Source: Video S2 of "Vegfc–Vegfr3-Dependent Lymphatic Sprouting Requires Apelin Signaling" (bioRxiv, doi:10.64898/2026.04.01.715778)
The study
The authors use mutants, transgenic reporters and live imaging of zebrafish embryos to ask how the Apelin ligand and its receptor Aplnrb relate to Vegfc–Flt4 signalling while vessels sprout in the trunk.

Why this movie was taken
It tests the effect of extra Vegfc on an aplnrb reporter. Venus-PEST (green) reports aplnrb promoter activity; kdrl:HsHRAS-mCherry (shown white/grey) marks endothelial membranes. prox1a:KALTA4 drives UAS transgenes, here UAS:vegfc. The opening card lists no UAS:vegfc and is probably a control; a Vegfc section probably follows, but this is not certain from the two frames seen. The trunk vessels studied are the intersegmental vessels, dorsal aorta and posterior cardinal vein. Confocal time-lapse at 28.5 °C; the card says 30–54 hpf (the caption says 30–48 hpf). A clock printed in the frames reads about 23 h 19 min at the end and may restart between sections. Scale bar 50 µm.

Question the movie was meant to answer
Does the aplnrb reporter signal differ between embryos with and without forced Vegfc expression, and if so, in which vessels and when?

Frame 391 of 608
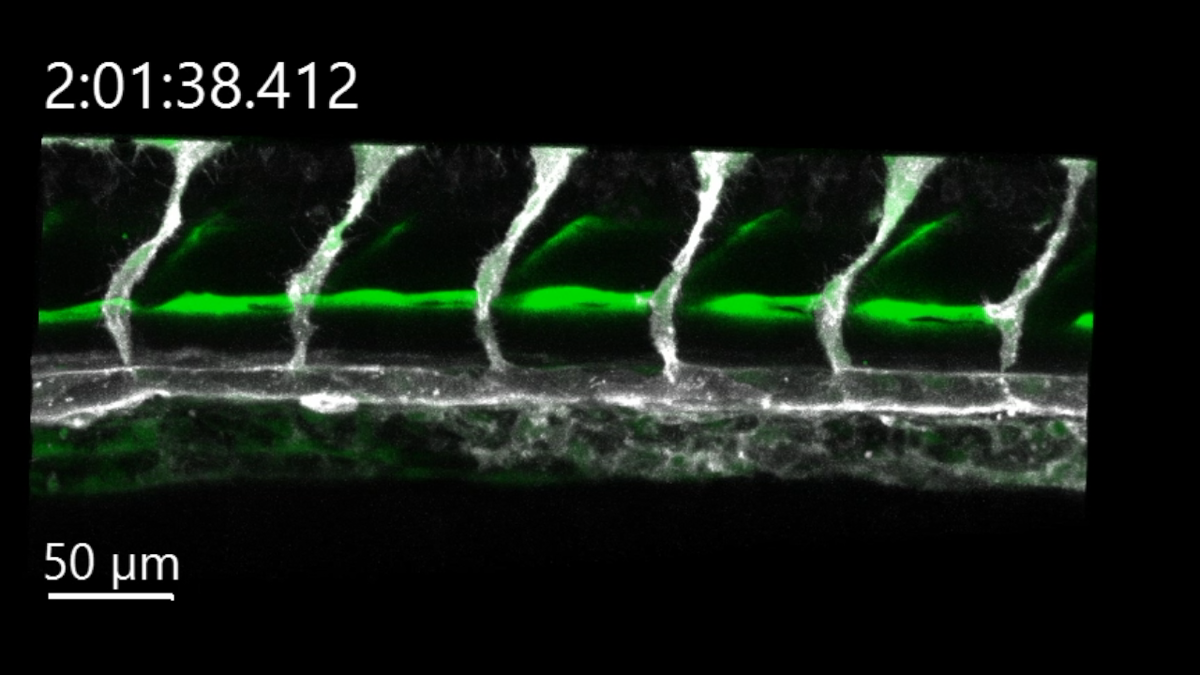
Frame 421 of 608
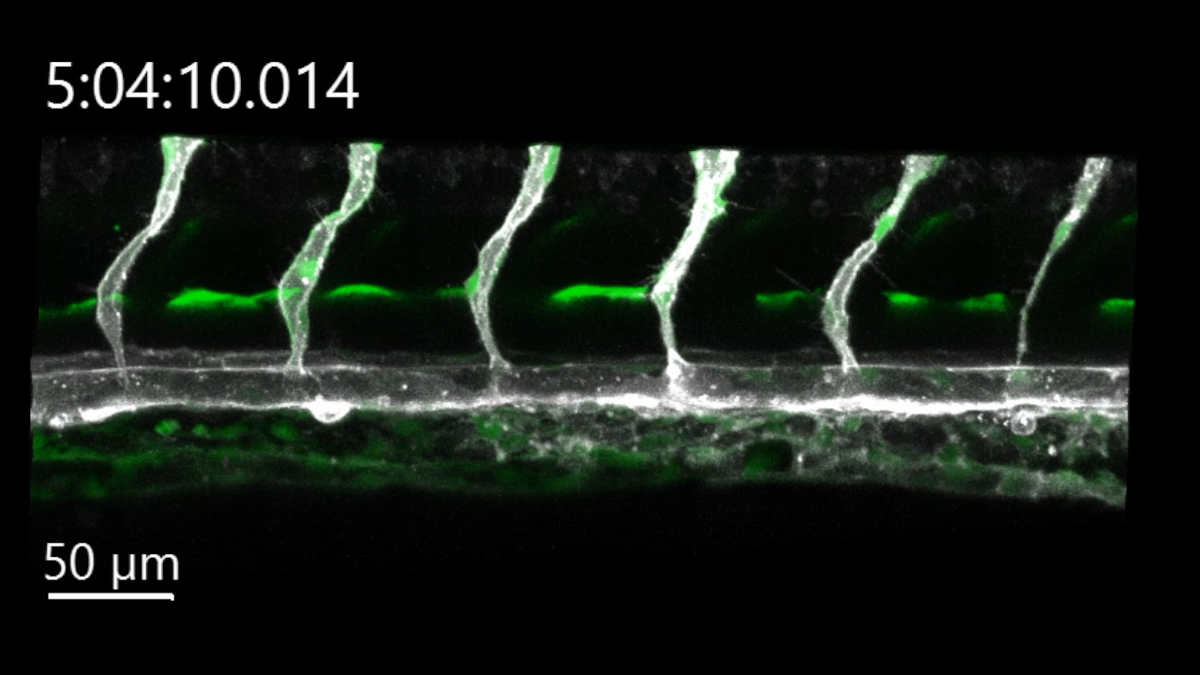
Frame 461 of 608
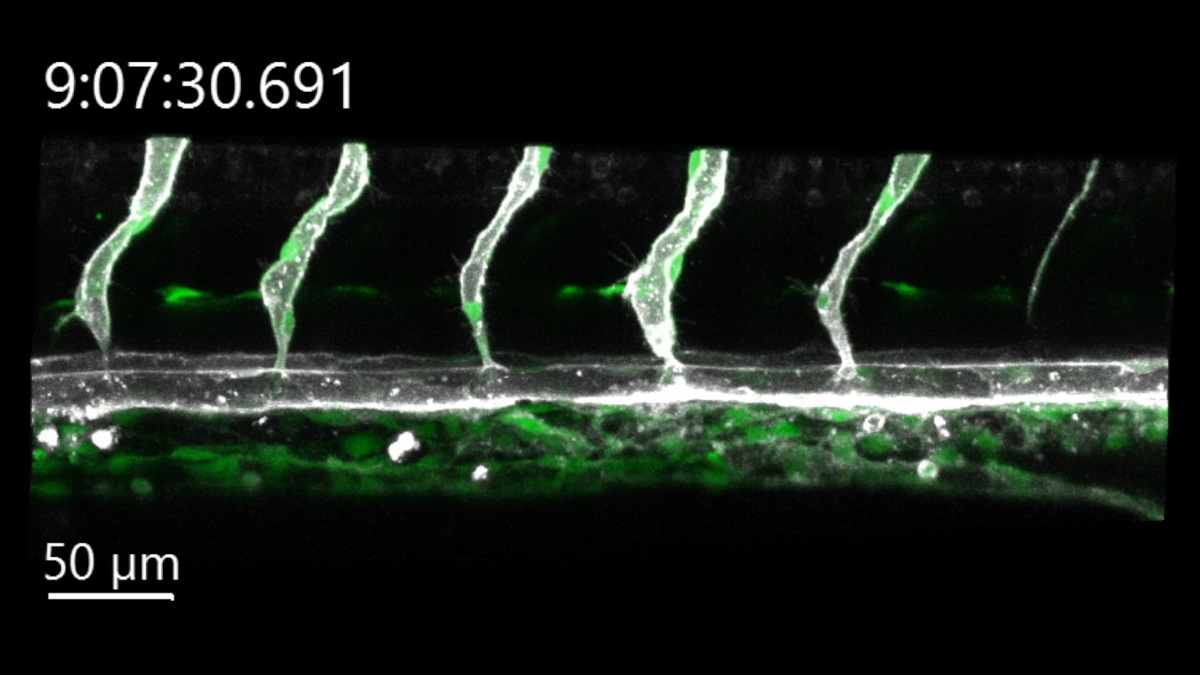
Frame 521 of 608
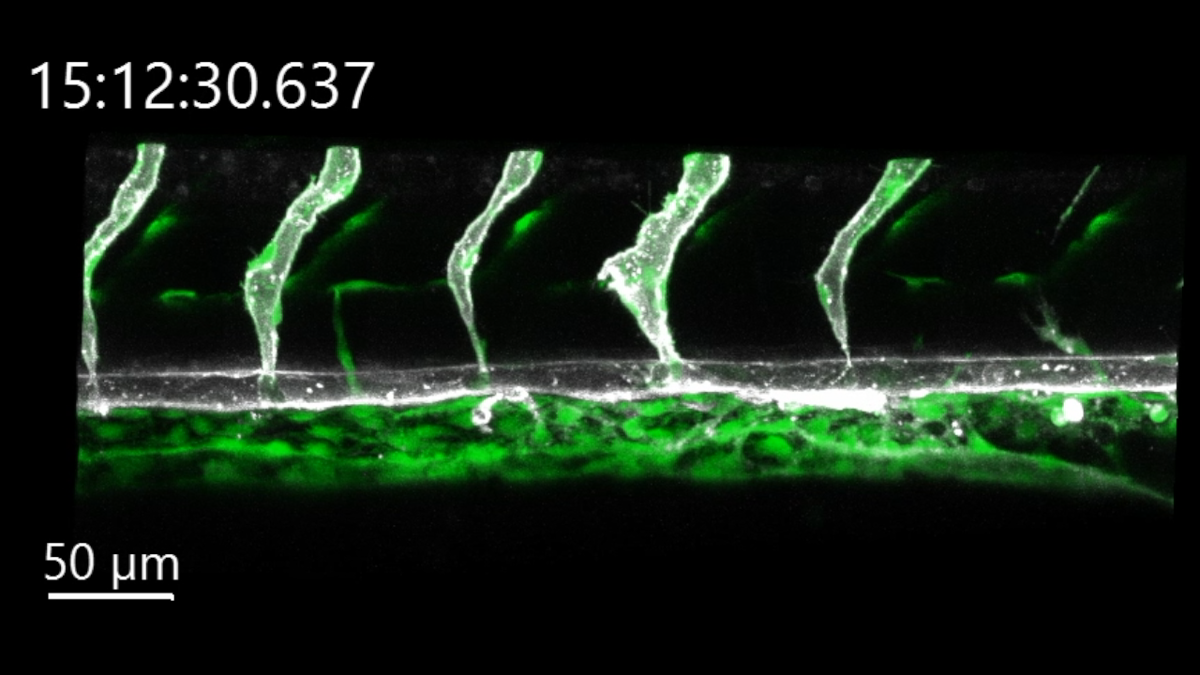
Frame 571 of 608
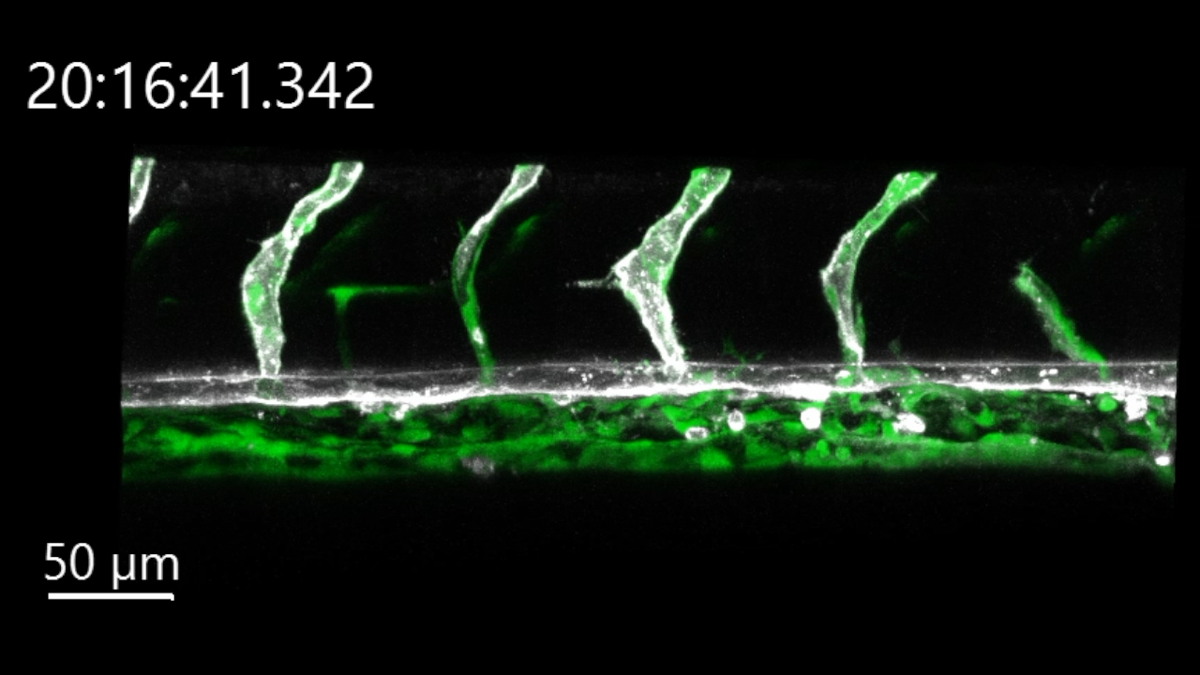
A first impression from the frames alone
Strong venous aplnrb reporter induction comes with late, sparse sprouting. Seen: venous-region Venus is clearly rising by 5-9 h, yet the first convincing sprout appears only at 12-14 h, with others from 15-18 h. The baseline embryo has a probable Venus-poor sprout by 6-8 h. Established: Vegfc normally promotes venous sprouting, so extra ligand would be expected to advance or multiply sprouts. Inference: raising the reporter and leaving the vein may be separable steps, and ectopic Vegfc might flatten the gradient that directs exit. Stage mismatch, different axial levels, or early sprouts missed for lack of mCherry could also explain it.

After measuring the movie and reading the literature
Late sprouting reflects the side shown, not delay
The apparent delay between Vegfc switching on a receptor reporter in the vein and cells leaving that vein is probably a viewing effect: a published still of the same embryo, likely showing its other side, has a reporter-positive process leaving the vein five hours before the first one visible in the movie.

In zebrafish, cells leave the posterior cardinal vein from about 36 hpf to form venous connections and lymphatics. The movie compares one control with one embryo expressing Vegfc broadly. The first reader saw the aplnrb reporter rise in the vein hours before any sprout, while the control seemed to sprout earlier, and suggested that Vegfc may raise the reporter yet delay exit.

What cannot be tested comes first: there is one embryo per condition, no other movie carries UAS:vegfc, and the full stacks are unavailable.

The reporter half is sound. Venous Venus climbs from 8.9 to 32.5 grey levels by 8 h and peaks at 82.7 at 15 h, against 1.6-5.3 in the control; the paper plots this (Fig. 6B). On the side shown, free sprouts number zero from 4 to 12 h and appear at 13-14 h, which favours the first reader. The control has about three connections in six segments by 6-8 h. However, these are mCherry columns on intersegmental vessels, whereas the Vegfc sprouts were mostly read in Venus. 'Sparse' does not hold: four routes in about six segments is ordinary by the paper's wild-type percentages.

The main evidence against a delay is a still in the paper. The Fig. 6A Vegfc panel at 38 hpf is the same embryo and moment as movie frame 451: six hand-picked midline landmarks fit one transform (errors up to 3.5 px in x, 11 px in y), and a curled structure matches at 45 hpf. The intersegmental vessels differ, with three of four bases off by 30-87 px and one coinciding, so I infer another depth, probably the opposite side. There, one reporter-positive process runs from a bright venous cell over the aorta and curves upward. It is not evident at 33 hpf, and a thick reporter-positive vessel stands there by 45 hpf. The movie does not show it even with stretched contrast.

So at least one process, in one of one embryo, left between 33 and 38 hpf, the normal time. One wild type in Movie S1 sprouts at about 7-9 h. That narrows the claim to this: the movie does not show a delay for the whole embryo. It does not show that sprout number is normal, and gradient flattening was never tested.

The nearest opened paper uses the same driver design and finds excess venous-derived cells at 3 dpf, without onset times.

By eye, the control still labelled 45 hpf matches movie time 6:04, so control stills should not be used for timing; the reporter conclusion stands.

A decisive test would time first exits on both sides of staged siblings with a strong venous marker.

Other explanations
1. Real Vegfc-induced delay through a flattened gradient, with reporter and exit separable: about 7%. For: 0 free near-side sprouts at 4-12 h, and the driver is broad. Against: the 38 hpf process in the same embryo; the same driver design gave excess venous-derived cells by 3 dpf, although that is not an onset measure.
2. Marker bias (contributor, about 50%, not exclusive): control connections are mCherry columns on ISVs; early Vegfc connections of that kind could be missed. For: free Vegfc sprouts at 15-17 h are Venus-bright and mCherry-poor; ISV4 base ambiguous. Untested further.
3. Ordinary side and segment variation (contributor, about 60%, not exclusive). For: wild types have only 48.3% venous and 41% (40.6%) lymphatic sprouts at 48 hpf in the paper's text; Fig. 5C shows about 40% vISVs.
4. Stage, axial-level or health mismatch between two single embryos: about 20% as contributor; cannot be resolved.
5. Reporter lag or bleaching: does not fit, since Venus rises well before near-side sprouts.

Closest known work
Nearest: PMC6516831 (Yap1, eLife 2019; opened). Same: prox1a:KalTA4 driving UAS:vegfc (a different UAS line), acting on venous-derived ECs. Differs: endpoint at 3 dpf (811 vs 343 ECs over four somites, excess at the myoseptum); no onset timing, no aplnrb.
PMC7264274 (Nat Commun 2020; opened in passages): floorplate Vegfc gives venous hyper-branching; mosaic mature VEGFC gives local hyper-sprouting. Differs: other drivers, no onset timing in passages read.
PMC8205915 (Grb2b; opened in passages): sprouts fail to emerge or remain thin filopodia; loss of function, no forced Vegfc in the passage read.
PMC6045644 (HHEX) and PMC7904002 (Vash1): search abstracts only. Koltowska 2015 and Shin 2016, cited by the Yap1 paper, were searched for and not found here, so not read.
Left as new: nothing established; only the unanswered question of exit timing and evenness under broad Vegfc.

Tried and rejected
Sprout detector: 0 objects at 4-12 h, positive on visible sprouts from 14 h; not taken as proof of absence, since it misses sprouts on ISVs and outside the displayed depth. Search for the figure's process in movie frames 421-491: only thin wisps at 7 h. Fig. 6A being another embryo: rejected by landmark and curl matching. The process being a muscle fibre: judged unlikely on a closer view, not excluded by a marker. Pixel correlation with the figure was impossible because figure files are not in the sandbox.

